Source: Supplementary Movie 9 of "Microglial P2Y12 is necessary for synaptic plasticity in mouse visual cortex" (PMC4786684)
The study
The authors close one eye of young mice during the visual critical period (monocular deprivation) and study microglia, the brain's resident immune cells, in the visual cortex. They test the role of P2Y12, a microglial receptor for ADP, using knockout mice and a blocking drug.

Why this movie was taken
It is part of the test of P2Y12 in microglial process motility after deprivation. It shows a living, anaesthetised P2Y12 knockout mouse (CX3CR1-GFP/+, so microglia are green) after 4 days with one eye closed, imaged by two-photon microscopy. The text places these recordings in the binocular visual cortex opposite the closed eye. Single panel, 12 frames, one every 5 min (about 1 h), no printed clock or scale bar. Frames are probably projections of a z-stack, but this is not stated for this movie. Non-deprived knockout mice were the comparison; they are not shown here.

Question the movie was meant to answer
How much do microglial processes extend and retract over an hour in a deprived mouse lacking P2Y12?

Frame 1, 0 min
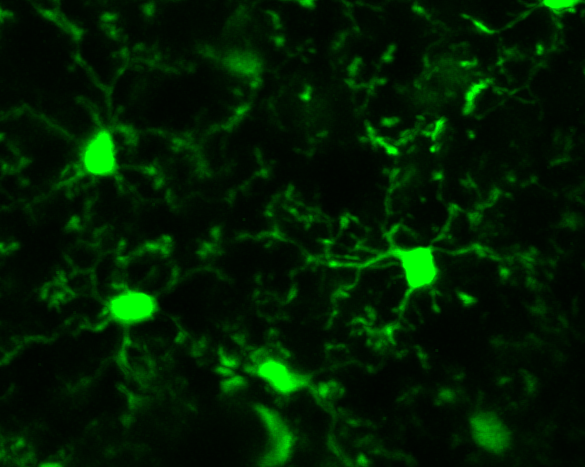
These are microglia, the resident immune cells of the cortex, filled with GFP expressed from the Cx3cr1 locus, so the label shows cell shape rather than P2Y12 or activity. In healthy brain, each microglial soma stays largely in place while its actin-driven processes extend and retract over minutes, sampling synapses and extracellular space within its own territory. P2Y12, a Gi-coupled receptor, senses ADP and is known to steer processes toward injury; whether it also tunes motility when deprivation alters visual input is less obvious. Here the cells lack it after four days of eye closure, and the next hour tests how much their processes still turn over.

At the start the microglia are ramified. Several compact, well-separated somata send out thin primary processes that divide into fine, knobbly arbors. The cell in the close-up shows this best: a long forked process leaves one side, and further processes leave its other corners, so its arbor surrounds the soma. Losing P2Y12 has therefore not prevented elaborate branching, and no processes converge on a common point as they would around an injury. Apparently detached pieces are probably branches whose connections lie outside the imaged depth. The smooth crescent low in the field may be a perivascular macrophage, which also expresses CX3CR1. Motility cannot be judged yet.

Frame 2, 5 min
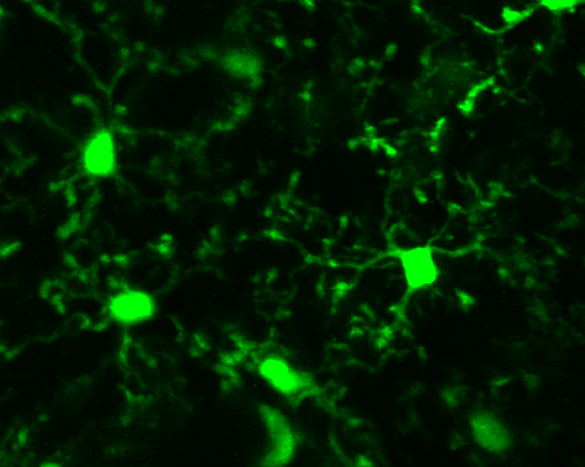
The microglia are remodelling their finest branches within five minutes while holding their somata and main trunks in place, as expected of surveillance rather than migration. The central cell keeps its long forked process, but the side branch below it now ends in a thicker, brighter tuft, and the tuft beneath the soma has rearranged. A short, bulb-tipped process at the soma's lower edge has nearly disappeared, probably by retraction. At the field's upper edge, another cell has gained a bright swelling on its process close to the soma, perhaps a new protrusion.

Such turnover probably reflects local actin assembly and disassembly. It shows that P2Y12 is not required for rapid tip movement; in other work, baseline surveillance depends on the potassium channel THIK-1 and persists without P2Y12. Gains and losses are scattered among cells, with no shared target. A slight focal shift could explain some isolated pieces, but the unchanged trunks argue against it explaining everything.

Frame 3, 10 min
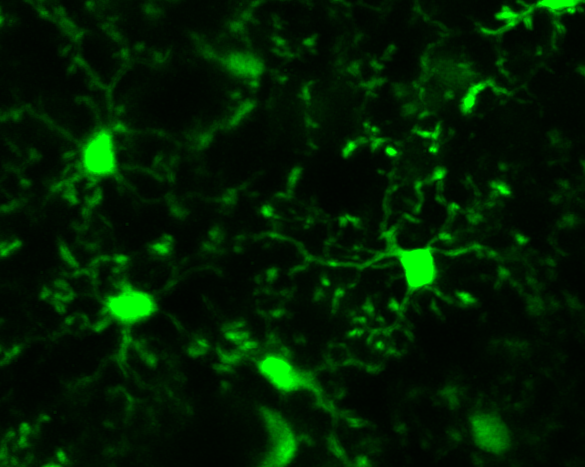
The microglia keep turning over their fine branches, and the central cell now reverses part of what it built in the previous interval. The thick tuft on the side branch below its long process has broken down to a faint stalk and a few small pieces, so that growth was probably a brief probe rather than a lasting contact. The swelling farther out on the same process has also thinned, while the trunk has kept its course. Just beyond it a faint tip has condensed into a bright round bulb, perhaps where membrane gathers at a contact.

Elsewhere the cell gains or reshapes branches: the crowded tuft beneath the soma opens into a looser set of curved twigs, the looped branch at its upper corner gives way to a broader, webbed base, and a thin process now runs from its lower edge toward a previously isolated bright piece. Local loss beside local gain suggests each branch is controlled semi-independently, probably through its own actin. Most somata stay put, although the body of the neighbour near the crescent edges slightly away from it. Processes show no shared direction, so this remains undirected surveillance without P2Y12, although small depth changes could hide fine links.

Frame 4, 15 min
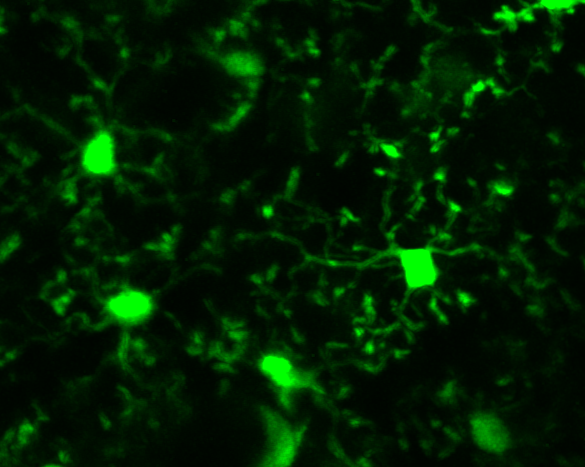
The microglia still redistribute membrane among their fine branches while most somata and the main trunks stay fixed, so brisk surveillance continues without P2Y12. In the central cell, the broad web at its upper corner has narrowed to a slim fork, and a short bulb-tipped process now projects beside it, probably a new protrusion. Beneath the soma, the looped twigs have opened into straighter branches beside a thicker column, and a faint rod has become stout. The thin link toward the outlying bright piece has weakened, so any contact there was probably transient. Farther out, one terminal swelling shrinks while its neighbour enlarges, again pairing loss with gain.

The crescent-shaped cell has gained a pointed corner, while the microglia beside it shows a blunt protrusion toward it. That microglia is the exception to the fixed somata: its body has shifted away from the crescent by about a sixth of its own diameter since 0 min, even as it sends the protrusion back. If the crescent is a perivascular macrophage, this could be remodelling along a vessel, but a slight depth shift could also reveal more of both cells. No shared target has emerged.

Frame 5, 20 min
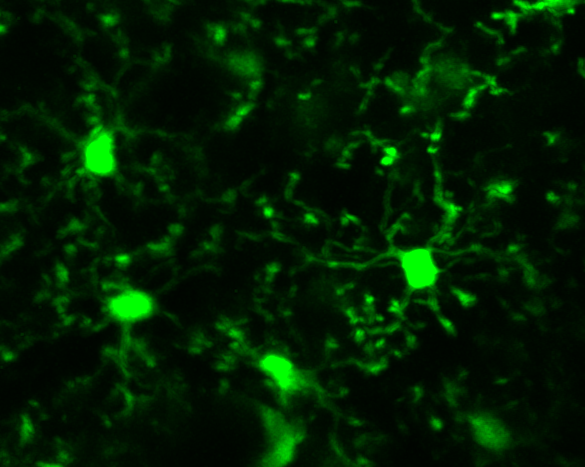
The central microglia is now enlarging two arms of its arbor while thinning others, so membrane and cytoplasm keep shifting among branches without P2Y12. Pieces that lay in a broken line above its soma now join into a thick, knobbly process. Since parts of that line were already present, this is probably local extension and thickening along an existing branch, although a branch tilting into the imaged depth would look similar. At the soma's lower corner, the stout rod has become a stalked process with a swollen tip that has advanced by about a third of a cell-body width, a clear extension. The short fork at the upper corner has lengthened, while a cluster of twigs between it and the thick process has largely faded.

Farther out, a spindle-shaped swelling has become two round bulbs, and the tuft beside it has spread into curved twigs. On the long process, a swelling has appeared along its side arm.

The cell body at the upper edge and two faint round bodies have dimmed while a third has brightened, as expected if the imaged depth shifted slightly. The crescent's pointed corner has softened but appeared before this shift, so remodelling there remains possible. The main somata stay put.

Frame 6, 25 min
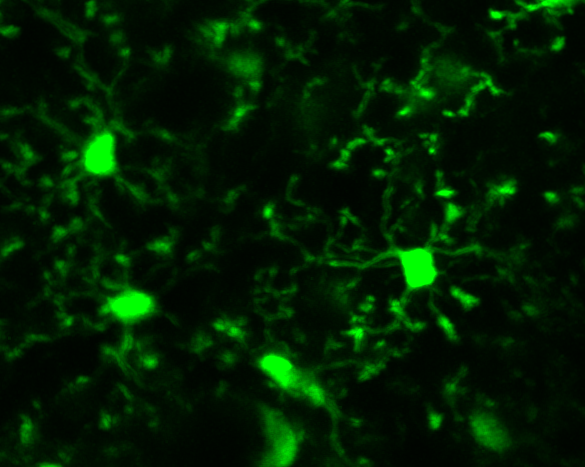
The central microglia is now dismantling one arm it had just enlarged while another keeps growing, so without P2Y12 some gains reverse within five minutes and others do not. The thick process above its soma has broken into a bulb and thinner fragments, and a bright rod now lies across its outer part, probably a new side protrusion. The short fork at the upper corner has lost most of one arm. The club-tipped process at the lower corner advances further and its tip swells. Beneath the soma, scattered twigs give way to a stout branch with a sideways foot and a compact tuft. On the long side branch, one swelling fades while another rises on a visible stalk.

Toward the neighbouring cell near the crescent, a lacework of fine twigs has become clearer; its owner is uncertain. That neighbour now bulges farther along its outgoing process, perhaps as cytoplasm moves into the trunk, with little further displacement of its body. Processes of the upper-left cell also look sharper, so some of these gains probably reflect depth. Opposite changes within one arbor still favour real, undirected remodelling.

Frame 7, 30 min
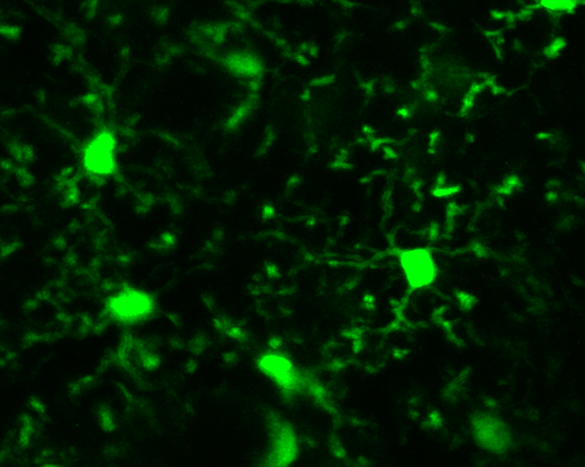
The central microglia refines the arm beneath its soma and keeps extending others, so its remodelling has not slowed after half an hour without P2Y12. The stout branch has become a slimmer, clearly forked process whose side arm still reaches the compact tuft, suggesting that a swollen growth was reshaped into finer twigs around a retained connection. Next to it, the club-tipped process has lost its visible stalk and become a kinked twig, yet its tip has moved farther out again, so this arm is probably still extending while it thins. A short stub now points toward a neighbouring bright piece. Above the soma, the rod across the outer arm has lengthened by about two thirds, while the bulb below it has narrowed to a column. The process opposite the long side branch gains a swelling at its end, probably as membrane and cytoplasm gather there.

The neighbour's bulging trunk has dimmed and the lacework beside it has broken up, which weakens the earlier idea of sustained cytoplasmic flow. The cell at the upper edge and a faint body farther up brighten to their 15 min level, so the imaged depth has probably returned and could explain the lost stalk, though not the advancing tip. Somata remain in place, and no common target appears.

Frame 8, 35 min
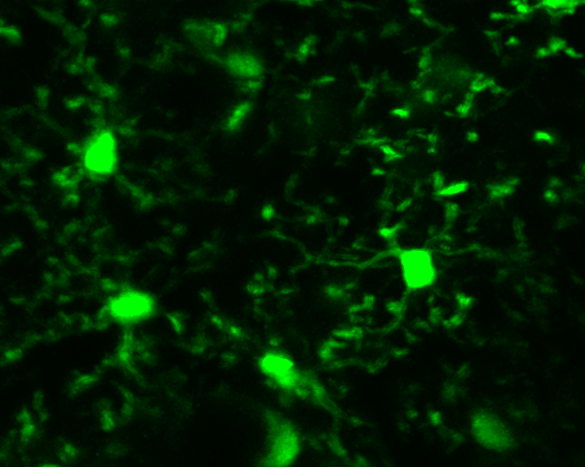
The central microglia swells the base of one arm while its outer part thins, so remodelling now reaches close to the soma without P2Y12. At the soma's upper corner, a slender looped process is replaced by a stout stalk with a bright head and a short side arm, while the long branch beyond it fades into pieces. Retracting membrane and cytoplasm may be collecting at the base, although a new protrusion is equally possible.

Beneath the soma, the fork is pruned to one thin, curved branch. It still runs toward the tuft, which has spread into elongated lobes, supporting the idea of a retained connection. Beside it, the kinked twig gives way to a hook of bright pieces. The terminal swelling gained by 30 min has already thinned, so that accumulation was brief, whereas the column above the soma now shows a visible stalk.

Finer processes of the upper-left cell look weaker, so depth may contribute. Somata hold position, and gains and losses remain undirected.

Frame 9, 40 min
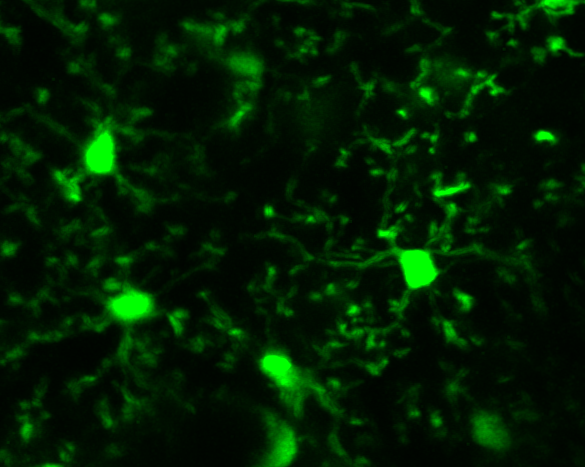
The central microglia is extending or refilling several arms at once, still without P2Y12 and without moving its soma. Above the stout stalk at its upper corner, a thin process now runs unbroken to the outer twigs, while the bright head has flattened. This weakens my earlier idea that the branch was retracting into its base: it either regrew within five minutes or had dipped out of the imaged depth. The process opposite the long side branch can be followed farther and now bends at its end. The soma's lower corner has sharpened to a point with a fine filament; a similar one stood there at 20–25 min, when the cell at the upper edge was also dim as it is now, so depth probably brought the same filament back into view.

Beneath the soma, the retained branch thickens near its base while the lobes it reaches break into short twigs. The neighbouring hook splits into a compact block and an elongated tuft, with a faint stalk leading from the soma toward the tuft. Gains outnumber losses in this cell, so depth may contribute, but they point in different directions, which fits surveillance rather than attraction to one source.

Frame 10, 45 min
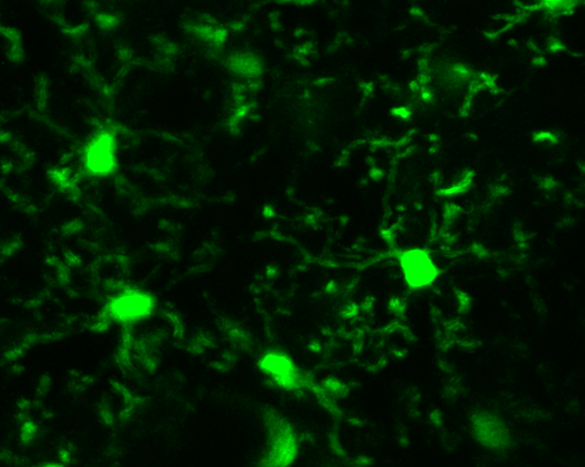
The central microglia now thins the arm beneath its soma at the base while reshaping its far end, so whole arms still change within five minutes without P2Y12. Where that branch had thickened, a rounded bulb sits on a barely visible link, and the twigs beyond form an arch with a new downward bend. The connection I called retained is therefore less certain; it may be retracting or have left the imaged depth.

At the soma's upper corner, the flattened head becomes a slim fork, probably a swollen tip splitting into finer protrusions, while the process beyond it persists. The filament at the lower corner also persists, but since the cell at the upper edge stays dim, this says little about growth. Opposite the long side branch, the process fades distally and gathers into a knob.

The neighbour near the crescent shows a thin process toward the central cell's twigs, much as it has since the start, but contact cannot be resolved. Clearer branches on the upper-left cell suggest some depth change. Somata stay fixed, and no common target appears.

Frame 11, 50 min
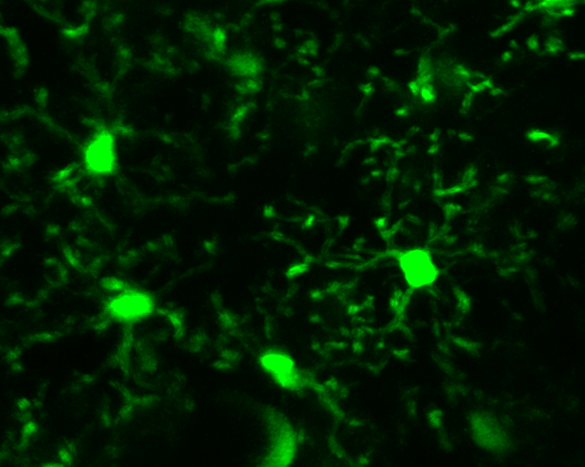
The central microglia rebuilds arms on two sides of its soma, so process growth is still brisk after 50 minutes without P2Y12. Beneath the soma, a continuous process again runs into a fork that reaches the twigs where only a bulb on a faint link remained. I now think this arm was refilled or came back into the imaged depth; it had probably not been lost. Along the long forked process, a thick club appears where there was only a faint piece, probably a swollen new protrusion, and a side branch can now be followed up to its triangular tip.

At the upper corner, the fork spreads into a Y with one bright bulb, while the process beyond it thins and beads, pairing gain with loss within one arm. The bright rod that had grown across the outer arm since 25 min now shrinks to about half its bright area, so even a longer-lived protrusion is being withdrawn or thinned. On the lower-left microglia, a lobe already lying against the soma swells and brightens. The neighbour's thin process toward the central cell is fainter but still traceable, so it may be a stable branch, although contact cannot be resolved. Somata stay fixed, and growth remains scattered.

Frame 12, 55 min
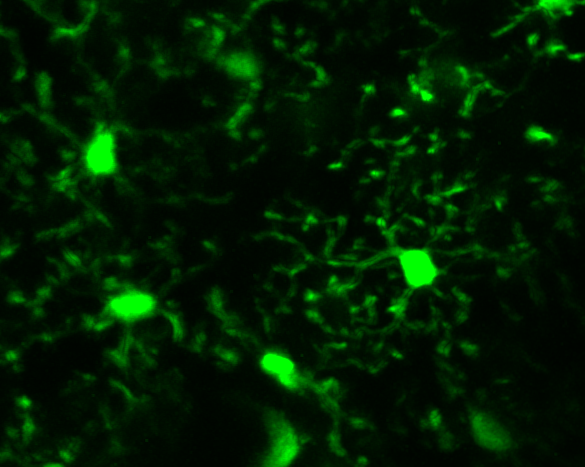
The central microglia ends the hour still trading one protrusion for another, so its surveillance has not run down without P2Y12. The thick club on its long forked process has given way to slim, forked twigs, suggesting that the swelling was reshaped into finer protrusions. On the same arm, the side branch to the triangular tip has thickened, and the thin bridge from that tip to a neighbouring swelling stays in place. At the far end of that line, the round bulb that had held its position since 10 min has flattened into a short twig, so a long-lasting tip can also be remodelled. At the soma's upper corner the bulb shrinks while the process beyond it becomes easier to follow, which argues against the retraction its beading hinted at. Farther out, an L-shaped branch loses its upright arm and a curved twig gains a bright tip.

On the lower-left microglia, the lobe that swelled by 50 min returns to its earlier brightness but remains, so the swelling was brief, though depth may contribute. Somata hold position and no common target has formed. Fast turnover therefore continues after deprivation without P2Y12, but whether its rate differs from non-deprived knockouts needs measurement.

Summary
Microglia survey cortex by extending and retracting fine, actin-driven processes from somata that stay largely in place. Here GFP fills cells that lack the ADP receptor P2Y12, after four days of eye closure. At 0 min they are already elaborately branched. By 15 min the central cell has rearranged the twigs beneath its soma, and by 30 min these have become a slim fork. From 15 to 30 min, a process at its lower corner advances by about two thirds of a cell-body width. Above the soma, a bright rod appears at 25 min, grows until about 40 min and thins by 50 min. The arm beneath the soma looks interrupted at 45 min and continuous again at 50 min, so it either regrew or left and re-entered the imaged depth. A thick club seen at 50 min on the long process is replaced by slim forks at 55 min.

The central cell's long trunk keeps its course, and no shared target draws the processes. Three main somata barely move; the neighbour near the crescent shifts away from it by about a quarter of its diameter, mostly in the first 30 min. The hour therefore shows scattered surveillance, with little sign of directed attraction.

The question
The movie answers this partly. At every five-minute step, roughly a third of the labelled area, mostly processes, is newly occupied and about as much is vacated, with little net change (about 30–43%, depending on the brightness cut-off). The twig pattern beneath the central soma at 0 min is essentially unrecognisable by 30 min, whereas the trunk is preserved. Reversals show this best: the tuft gained at 5 min is gone by 10 min, the arm enlarged at 20 min breaks up by 25 min, and the club comes and goes at 50–55 min. Fast motility thus persists without P2Y12 after deprivation.

These fractions also include noise and depth. The upper-edge cell dims at 20–25 min, recovers at 30 min and dims again from 35 min, while a faint body nearby does roughly the opposite, so the imaged depth probably wavered; the fine filament on the central soma comes and goes largely with it. The advancing tip and the growing rod continue across the 25–30 min change, so they are the safest evidence of real growth. In the study's separate movies of wild-type and knockout mice with no deprivation mentioned, the same measure gives at least as much turnover per frame, but single animals and unmatched imaging cannot test a difference. In other work, losing P2Y12 did not change baseline motility (PMC7769883) and blocking it did not change surveillance (PMC5783715). Whether deprivation or P2Y12 loss changes the rate remains open.

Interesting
1. Twigs differ in lifetime. A round bulb above the central cell's long process holds its place from 10 to 50 min, and a bright piece beside the soma from 0 to 40 min, while nearby twigs rearrange. They could mark longer contacts with synapses or cell bodies. Moderate confidence in the persistence, low in the cause; co-imaging labelled synapses or neurons would test it.

2. Swollen tips often give way to finer forks (45, 55 min). They could be membrane reservoirs for new protrusions, or engulfing cups. Moderate confidence in the pattern, low in its function; faster imaging with membrane, actin and lysosome reporters would separate these.

3. The crescent-shaped cell gains a pointed corner at 15–25 min, and the neighbouring microglia shows a blunt protrusion toward it at 15–20 and 40 min that is weak or absent at 0 and 55 min, even though its body shifts away. This could be recurrent contact with a perivascular macrophage. Low confidence because depth shifts could contribute; a vessel dye, macrophage marker and full z-stacks would test it.

